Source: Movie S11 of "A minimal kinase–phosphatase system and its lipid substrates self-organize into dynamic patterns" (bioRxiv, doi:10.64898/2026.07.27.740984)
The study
The authors purify two Legionella pneumophila effector proteins, the phosphatidylinositol (PI) 3-kinase MavQ, which makes PI3P from PI, and the PI 3-phosphatase SidP, which removes that phosphate. They place them on artificial membranes and test how the proteins and their lipids behave over time.

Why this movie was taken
To follow the kinase and its lipid product together. There are no cells: a flat supported lipid bilayer (95% DOPC, 5% PI, trace ATTO 647N PE) on glass lies under buffer with 20 nM MavQ (25% mEGFP-tagged), 2 µM SidP (not labelled here) and 20 nM of the PI3P probe mTagBFP2-2xFYVE_Hrs. ATP was added just before imaging. Spinning disk confocal. Three panels of the same field: left, MavQ (orange-yellow); middle, PI3P probe (purple); right, overlay. The printed clock runs from 0 to 180 min over 91 frames, about 2 min apart. Scale bar 50 µm.

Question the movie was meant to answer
How are MavQ and the PI3P probe distributed on the membrane over time after ATP addition, and how do the two signals compare?

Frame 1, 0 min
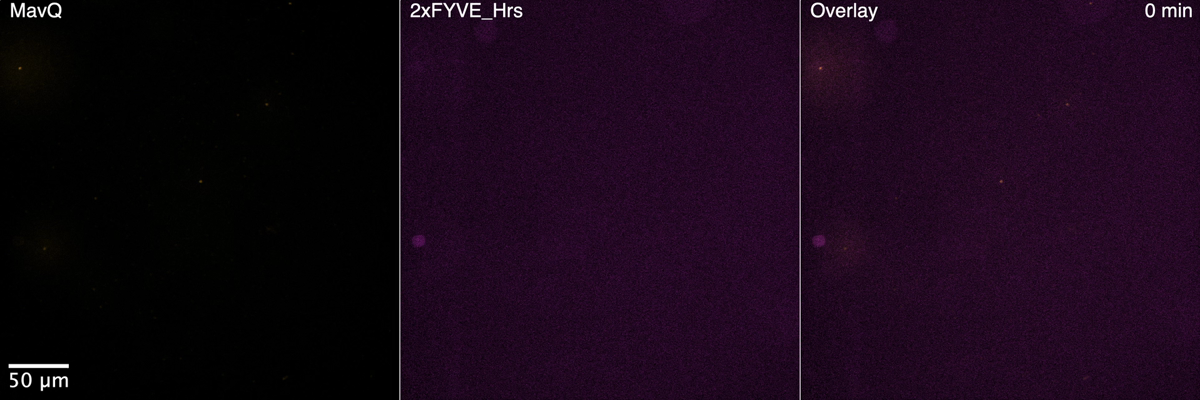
This is a minimal lipid-signalling circuit rebuilt without cells. MavQ takes phosphate from ATP and puts it on the 3-position of PI in a fluid bilayer, making PI3P, and SidP, unseen here and in 100-fold molar excess over MavQ, takes that phosphate off again. The tandem FYVE domains of Hrs bind PI3P, so the probe's membrane signal reports the balance between the two enzymes, while the mEGFP-tagged fraction shows where the kinase sits. In earlier work, these effectors organised into moving patterns on host membranes, attributed to kinase recruitment by its own product opposed by the phosphatase. The experiment asks whether the purified pair can pattern a flat membrane, and whether kinase and product coincide or one leads.

With ATP just added, the circuit is essentially at rest. MavQ is almost absent from the bilayer apart from sparse puncta, probably aggregates or membrane-bound clusters. The probe is faint and nearly even even after brightening, fitting unbound probe and background rather than PI3P domains; its few round spots lack matching MavQ and may be debris or membrane defects. Two puncta carry broad MavQ halos, which could be early recruitment around seeds or out-of-focus light; only later frames can distinguish these.

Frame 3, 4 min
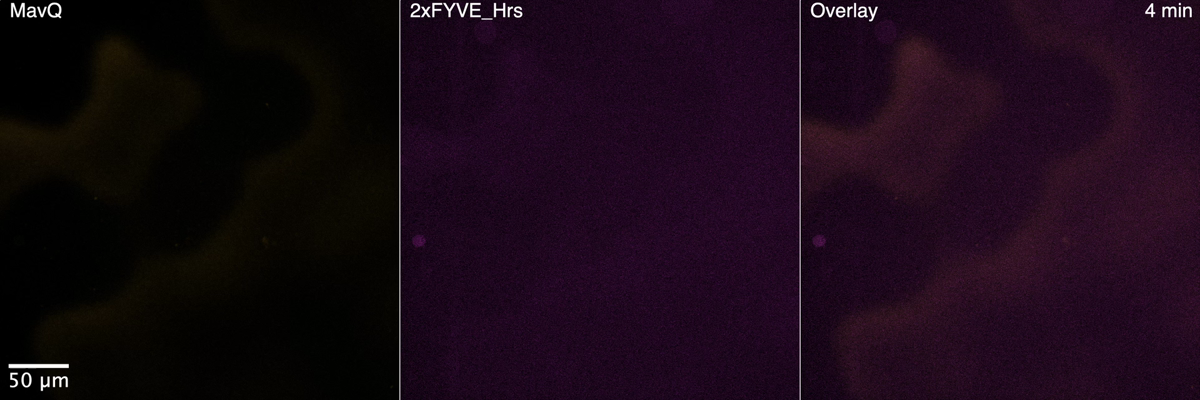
The MavQ-SidP circuit has switched on, and its first kinase domains are already collapsing from the middle outward. By 2 min MavQ has spread in broad halos around several puncta, including ones bare at the start, while the earliest halo has become an empty disc with a MavQ rim. By 4 min the other halos have emptied and some clearings have joined, leaving MavQ in connected bands and a concave-sided patch between clearings. Puncta persist inside some clearings, so the first halos were early recruitment rather than out-of-focus light, and bleaching cannot easily explain such local loss.

This fits an excitable response: PI3P probably recruits more MavQ, then delayed SidP activity removes it and releases the kinase. The trailing edge is sharp and the outer side diffuse, suggesting collective collapse rather than simple diffusion. The probe is only slightly lower in some clearings and higher along parts of the bands, broadly matching MavQ, but too weak to show which leads.

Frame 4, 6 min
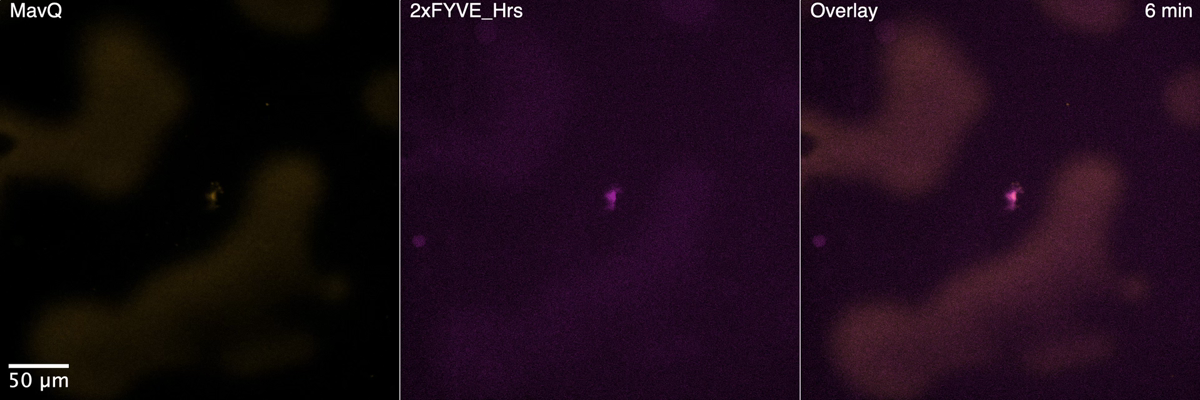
The circuit is moving from spreading fronts to separate MavQ-rich domains. MavQ has left the diffuse outer side of the lower band and the rim at upper right, while the band's inner edge has stayed near its earlier position. "Middle outward" therefore no longer covers the whole collapse, since membrane ahead of the clearings has emptied too. The remaining band is evenly filled, the patch opposite has rounded and lost some of its concavity, and small islands of MavQ remain or have formed nearby.

Local kinase feedback probably sustains MavQ where PI3P is dense enough, while SidP clears weaker regions; competition for limited MavQ could have the same effect. The 2-min sampling cannot separate retention from loss and rebinding.

The probe is now visibly raised in the two large domains, with softer edges than MavQ, which supports PI3P co-enrichment but not an order. An irregular clump carrying both signals has appeared in a clearing without a halo, probably a settled aggregate or lipid fragment.

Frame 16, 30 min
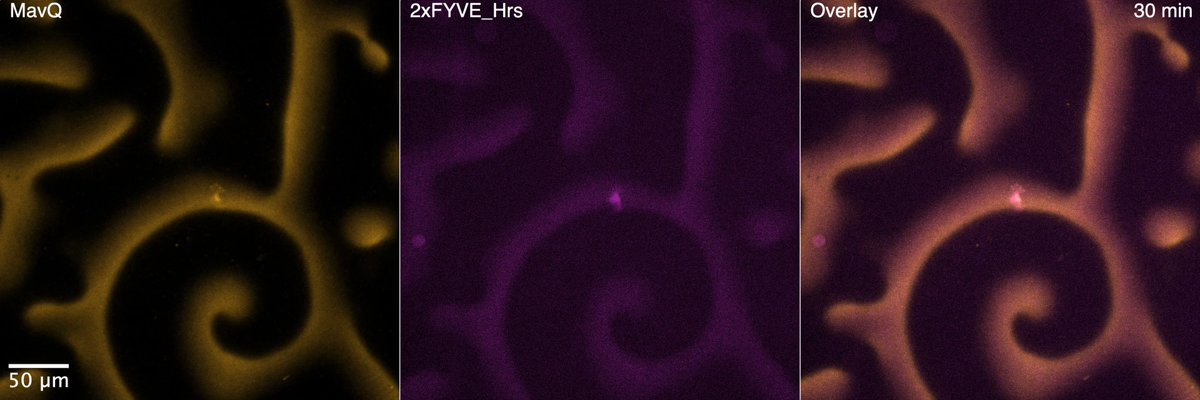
The kinase-phosphatase circuit now behaves as an excitable medium, with travelling waves that wind into a spiral. By 8-10 min both filled domains had hollowed and their MavQ outlines had advanced into membrane that was bare at 6 min. They were therefore a transient phase rather than feedback-sustained domains, and cleared membrane can be re-excited. Facing waves met by 14 min, thinned into one band and broke by 20 min instead of crossing, as expected if spent membrane is briefly refractory.

A free end, left when the wall between two clearings opened at 12 min, curled from 16 min and now winds through about a turn. Its outer arm advances at roughly 6 µm/min, so binding and catalysis, not carriage of the same molecules, probably drive it.

The probe follows every wave but not with the same profile. Its rear edge lies 2-3 µm ahead of MavQ's and its peak about 5 µm ahead, whichever way the wave travels, so PI3P signal peaks and starts to fall about a minute before MavQ is lost. SidP may clear PI3P first and MavQ let go later, although MavQ could also displace the probe at the rear.

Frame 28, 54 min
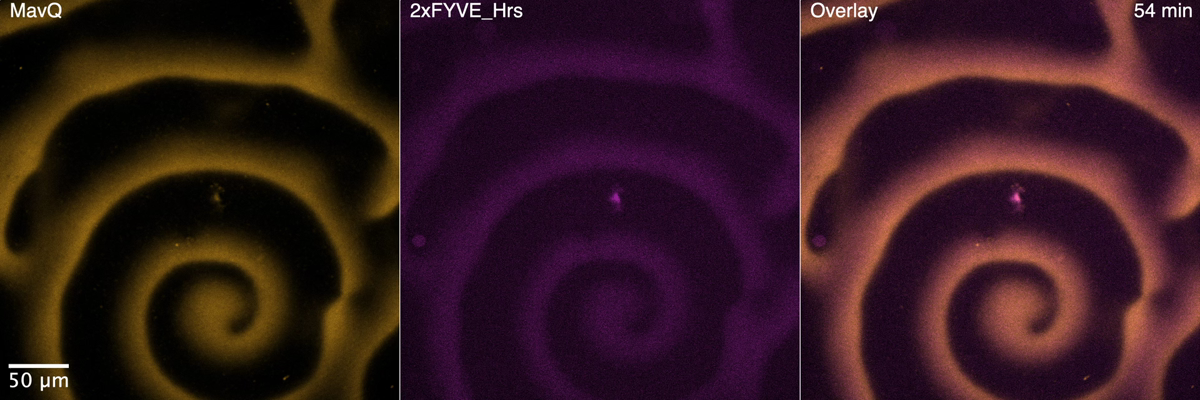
The spiral has become the pacemaker of this membrane, sending out waves that absorb the irregular bands around it. Along its upper side successive rears lie about 75 µm apart and move outward at roughly 5 µm/min, giving a period near 16 min. MavQ rears cross the fixed clump near 32-34 min and again at 50 min. The clump neither moves nor starts waves, and spent membrane therefore regains excitability within one cycle, probably as SidP regenerates PI and MavQ can rebind.

The older bands merged with the outer arm from 34 min rather than crossing it, which supports refractoriness. At 38 min the arm had broken at lower right; its free end joined the next turn by 42 min, left a small hook at 46 min and was absorbed by 50 min, while the original core persisted.

The probe repeats every turn, so PI3P cycles with MavQ. Diffuse fronts remain relatively probe-rich and sharp rears MavQ-rich, making the offset reproducible, but probe displacement by MavQ is still possible.

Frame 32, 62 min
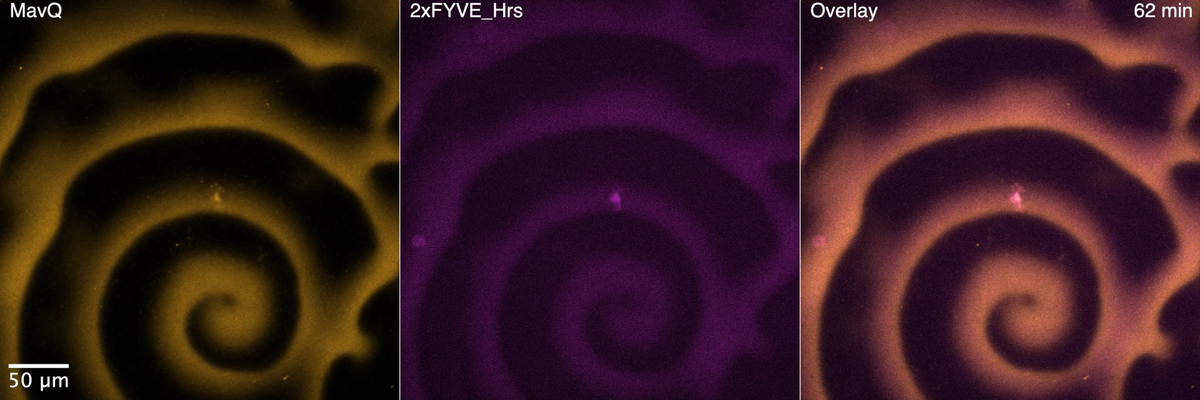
The spiral keeps pacing the membrane: MavQ rears above the core moved about 38 µm outward in 8 min, and the core made roughly half a turn, matching the earlier speed and period.

Recovered membrane now also excites ahead of the wave. A faint MavQ patch, separate from the advancing arm and already present just behind the last rear at 52-54 min, strengthened and joined the arm's front by 58-60 min, leaving a broad bulge while the rear stayed smooth. This membrane is probably near threshold, either because a little MavQ stayed behind when the rear passed or because some rebound, so that feedback starts locally. At 54-58 min the patch carries less probe than ordinary fronts do at the same MavQ level, and by 60-62 min it matches them. Kinase can thus be present before much PI3P signal builds up; the shortfall is small, but ordinary fronts with this little MavQ do show probe, so dimness alone is an unlikely explanation.

To the right of the core, the inner turn's front reached the outer band by 60-62 min and closed the clearing between them. This breaks the regular spacing, and the lobed clearing beyond suggests continuing wave collisions there.

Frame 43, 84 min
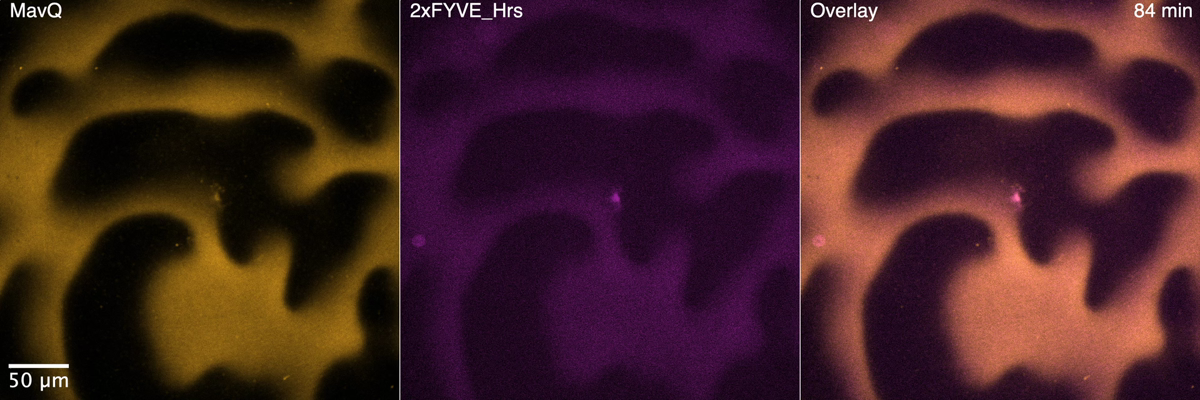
The spiral has lost its core, so its pacemaker is gone and the membrane is shifting toward broad, longer-lived MavQ-rich areas. By 66 min MavQ had nearly closed the central clearing, and from 70 min it filled the core evenly. That plateau then broadened and joined the band on its right, staying bound for about 14 min, close to a whole spiral cycle. The probe is raised there too, so PI3P also persists: kinase feedback probably outpaces SidP locally, through slower phosphatase action or accumulated PI3P and MavQ, which these frames cannot separate.

The waves already launched kept moving outward, but unevenly: the rear directly above the core slowed from about 4.6 to 2-3 µm/min, while its left part held roughly 4.5. To the right, the arm was cut from the plateau by 72 min, opening one clearing into the next, and its end then spread back into bare membrane with a diffuse, relatively probe-rich front. Elsewhere bands merged, enclosing clearings. The plateau is not fixed, however: MavQ-poor fingers cut into its upper edge by 80-84 min, so MavQ can still be cleared.

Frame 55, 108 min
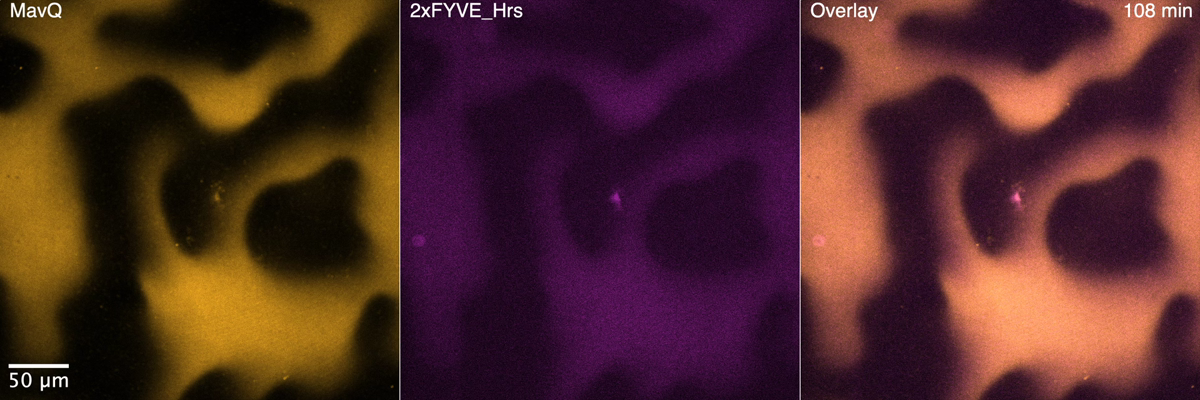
The circuit has not locked into a static pattern: short wave segments now break, rejoin and change direction around a long-lived MavQ-rich plateau. By 92 min the arm above the lower-left clearing had separated from the plateau near the fixed clump. A finger rising from the plateau to the clump's right joined the band above by 92-96 min, then swept left over the clump as a wave, sharp behind and diffuse ahead. The clump therefore saw two MavQ rears, at about 92 and 100-102 min, so locally membrane can re-excite faster than the spiral's 16-min cycle. By 104 min this band had split from the area above. A second rear advances from the right-hand clearing, both at roughly 4-5 µm/min.

The plateau's centre, in contrast, has kept MavQ and raised probe since about 70 min. PI3P production probably outpaces SidP there, while clearance still wins at its edges; uneven kinase density or local lipid history could explain the difference. The probe still follows MavQ in both behaviours.

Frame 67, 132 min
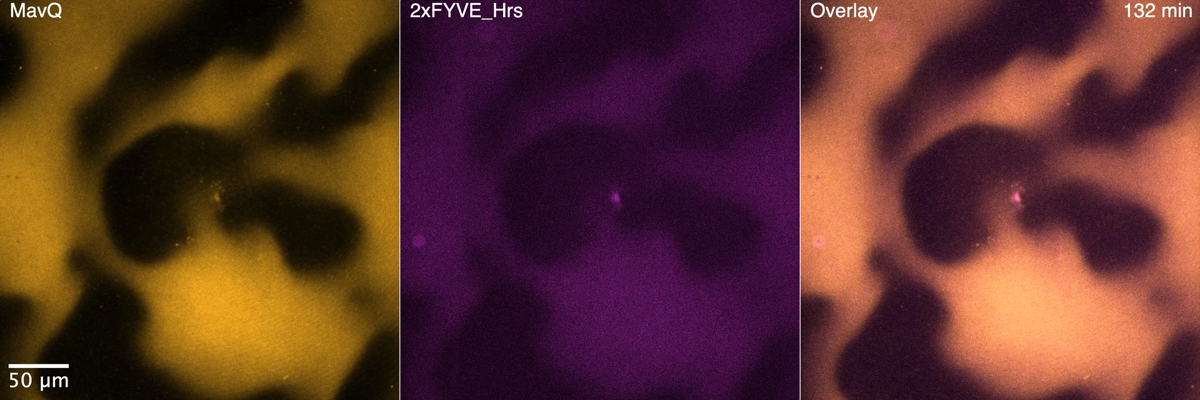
The circuit keeps cycling around the plateau, with SidP-type clearance and MavQ recovery passing over the same membrane. The right-hand clearing's sharp rear crossed the clump at about 114 min and covered roughly 120 µm between 108 and 132 min, a steady 5 µm/min. Its speed barely changes, which fits a wave in recovered membrane rather than a domain settling.

Behind it, membrane bare since at least 108 min regained faint MavQ by 116-120 min. This patch widened into a tongue from the right and by 132 min met the band above, splitting the clearing, much like the earlier patch ahead of the wave. A plateau finger also rises to the clump again, as near 92 min.

Clearings travel too: a round one crossed the plateau's right flank at about 4 µm/min, MavQ refilling behind it, and opened into the larger clearing by 128 min. A small enclosed one above filled in by 124-128 min. The plateau's centre still holds MavQ and raised probe after an hour, and membrane at the left margin has kept MavQ since about 75-80 min. In both, MavQ is still climbing while the probe has levelled off since about 100-110 min, so kinase and PI3P signal no longer rise together. PI3P, free probe or binding space may be limiting, or the probe may bleach.

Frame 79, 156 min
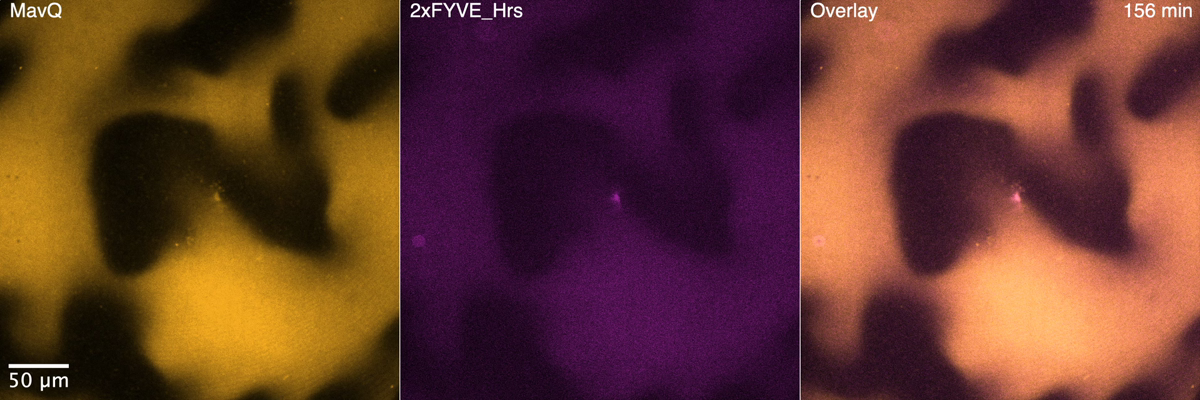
The MavQ-SidP circuit is still excitable two and a half hours after ATP addition, so fuel has probably not run out. A new clearance wave grew from the left tip of the lower-right clearing, the part the tongue had cut off, and crossed the clump near 136 min, about 22 min after the last rear there. It joined the upper-right clearing by 140 min, cutting the tongue off from the band above, and its sharp left rear then ran at about 6 µm/min until roughly 150 min before slowing.

Ahead of it, MavQ refilled the older clearing and split it in two by 152 min. That older clearing's own rear had stalled on its left from about 134-136 min, and the new rear slowed within about 10 µm of the same line. Membrane beyond it has held MavQ since about 75-80 min and probably resists clearance.

The new clearing also cut rightward with a sharp edge, while the remnant of the lower-right clearing shrank and was absorbed at that edge by 156 min. MavQ is now creeping back near the clump from the plateau. The plateau's centre keeps MavQ and raised probe, and the probe mirrors the larger clearings without resolving order.

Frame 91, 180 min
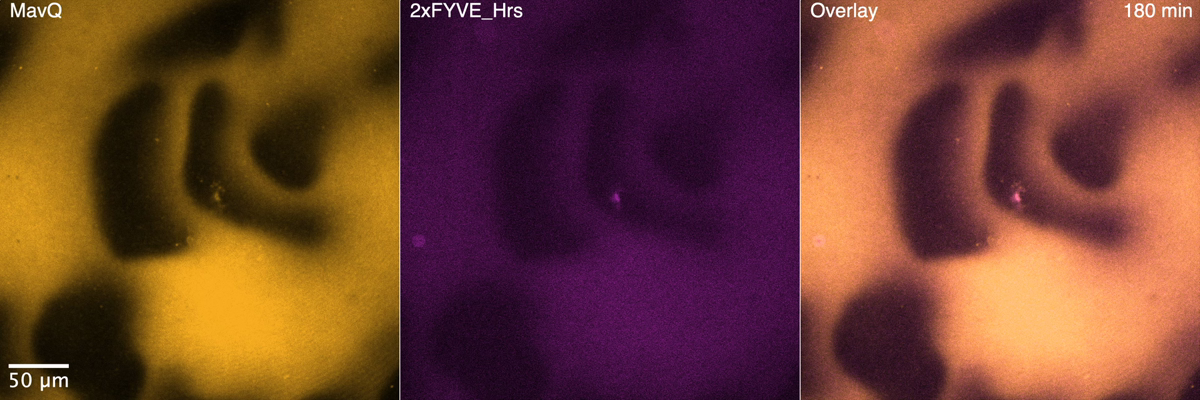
The circuit still sends out repeated travelling waves, ending the three hours out of balance rather than settled. MavQ creeping up from the plateau closed off the left clearing by 164 min. The clearance edge beside the clump then swept left at about 6-7 µm/min, with MavQ refilling behind it. A second clearing, grown from the narrow one above and joined to the first one's right-hand remnant, crossed the clump near 174-176 min, and a third now follows. The clump therefore saw rears about 17 min apart, close to the spiral's period, so recovery time probably still sets the rhythm although no core is visible.

The old left clearing refilled in its middle by 172 min while its ends moved apart. The new rear then slowed and stopped within about 10 µm of where the last had stalled, the third rear to halt there, supporting local resistance to clearance.

The probe follows these clearings and stays raised on the plateau. Kinase and PI3P thus remain largely co-distributed, and at the remaining sharp rears the probe edge still lies about 2 µm ahead of MavQ's, though probe displacement remains possible. MavQ keeps accumulating on persistently covered membrane, whereas the probe there stays level.

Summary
MavQ makes PI3P from PI and SidP removes the phosphate. The patterns fit an excitable circuit: PI3P probably recruits more MavQ until delayed SidP activity clears both and regenerates PI. SidP is unlabelled here, so its part is inferred, but in the paper's control movie MavQ covers the membrane evenly without SidP, and no pattern forms without ATP.

At 0 min the bilayer carried only sparse MavQ puncta. By 2-4 min MavQ halos spread around several puncta and emptied from the middle. Brief filled domains at 6 min hollowed into waves by 8-10 min, and colliding waves merged or broke rather than crossed. A free end curled from 16 min into a spiral that paced the membrane every 16-18 min, its waves moving at roughly 5 µm/min. From 66-70 min its core filled and became a long-lived plateau rich in MavQ and PI3P probe. Clearings then travelled through largely MavQ-covered membrane, with refilling behind them, and crossed the same spot repeatedly until 180 min. The circuit never settled visibly.

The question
MavQ and the PI3P probe are largely co-distributed from 2 min on, weakly at first and closely from 10 min. Both are low in clearings and raised in bands, in the spiral, on the later plateau and around travelling clearings.

The profiles are not identical. At sharp rears the probe's edge lies 2-3 µm ahead of MavQ's and its peak about 5 µm ahead, roughly a minute earlier, in waves travelling in different directions; it recurs in a companion movie with labelled PI. So the probe peaks and falls while MavQ is still rising. At the wave front the two rise together within the 2-min sampling, and the patch at 54-58 min was MavQ-rich first. The movie therefore answers distribution and order of loss, but not which starts a wave. Earlier PI3P removal by SidP and probe displacement by MavQ both remain possible. Later, on persistently covered membrane, MavQ keeps climbing after about 110 min while the probe stays level.

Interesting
1. The circuit inverts, from MavQ bands on mostly bare membrane (about a third covered at 36 min, half by 72 min) to clearings in mostly covered membrane (132-180 min). The balance may drift toward the kinase through MavQ accumulation or falling SidP activity. A companion sample left unilluminated for 180 min was also largely covered, so light damage is an unlikely cause. Adding fresh SidP late, or labelling it and calibrating MavQ density, would test the rest.

2. A plateau and a left margin that keep their MavQ coexist with moving clearance waves for about 100 min, and three rears stall at nearly the same line beside that margin (near 136, 152-156 and 174-178 min). This could mean two local regimes, set by MavQ density or lipid history. I am fairly sure of the persistence, less of the regimes. Bleaching the plateau would show whether MavQ still exchanges; repeating on fresh bilayers would show whether position matters.

3. MavQ rises gradually but leaves at a sharp edge, after the probe has begun to fall, suggesting cooperative release once PI3P drops. The asymmetry and offset are reproducible, the mechanism a guess. Faster imaging with labelled SidP and varied probe dose would test it.

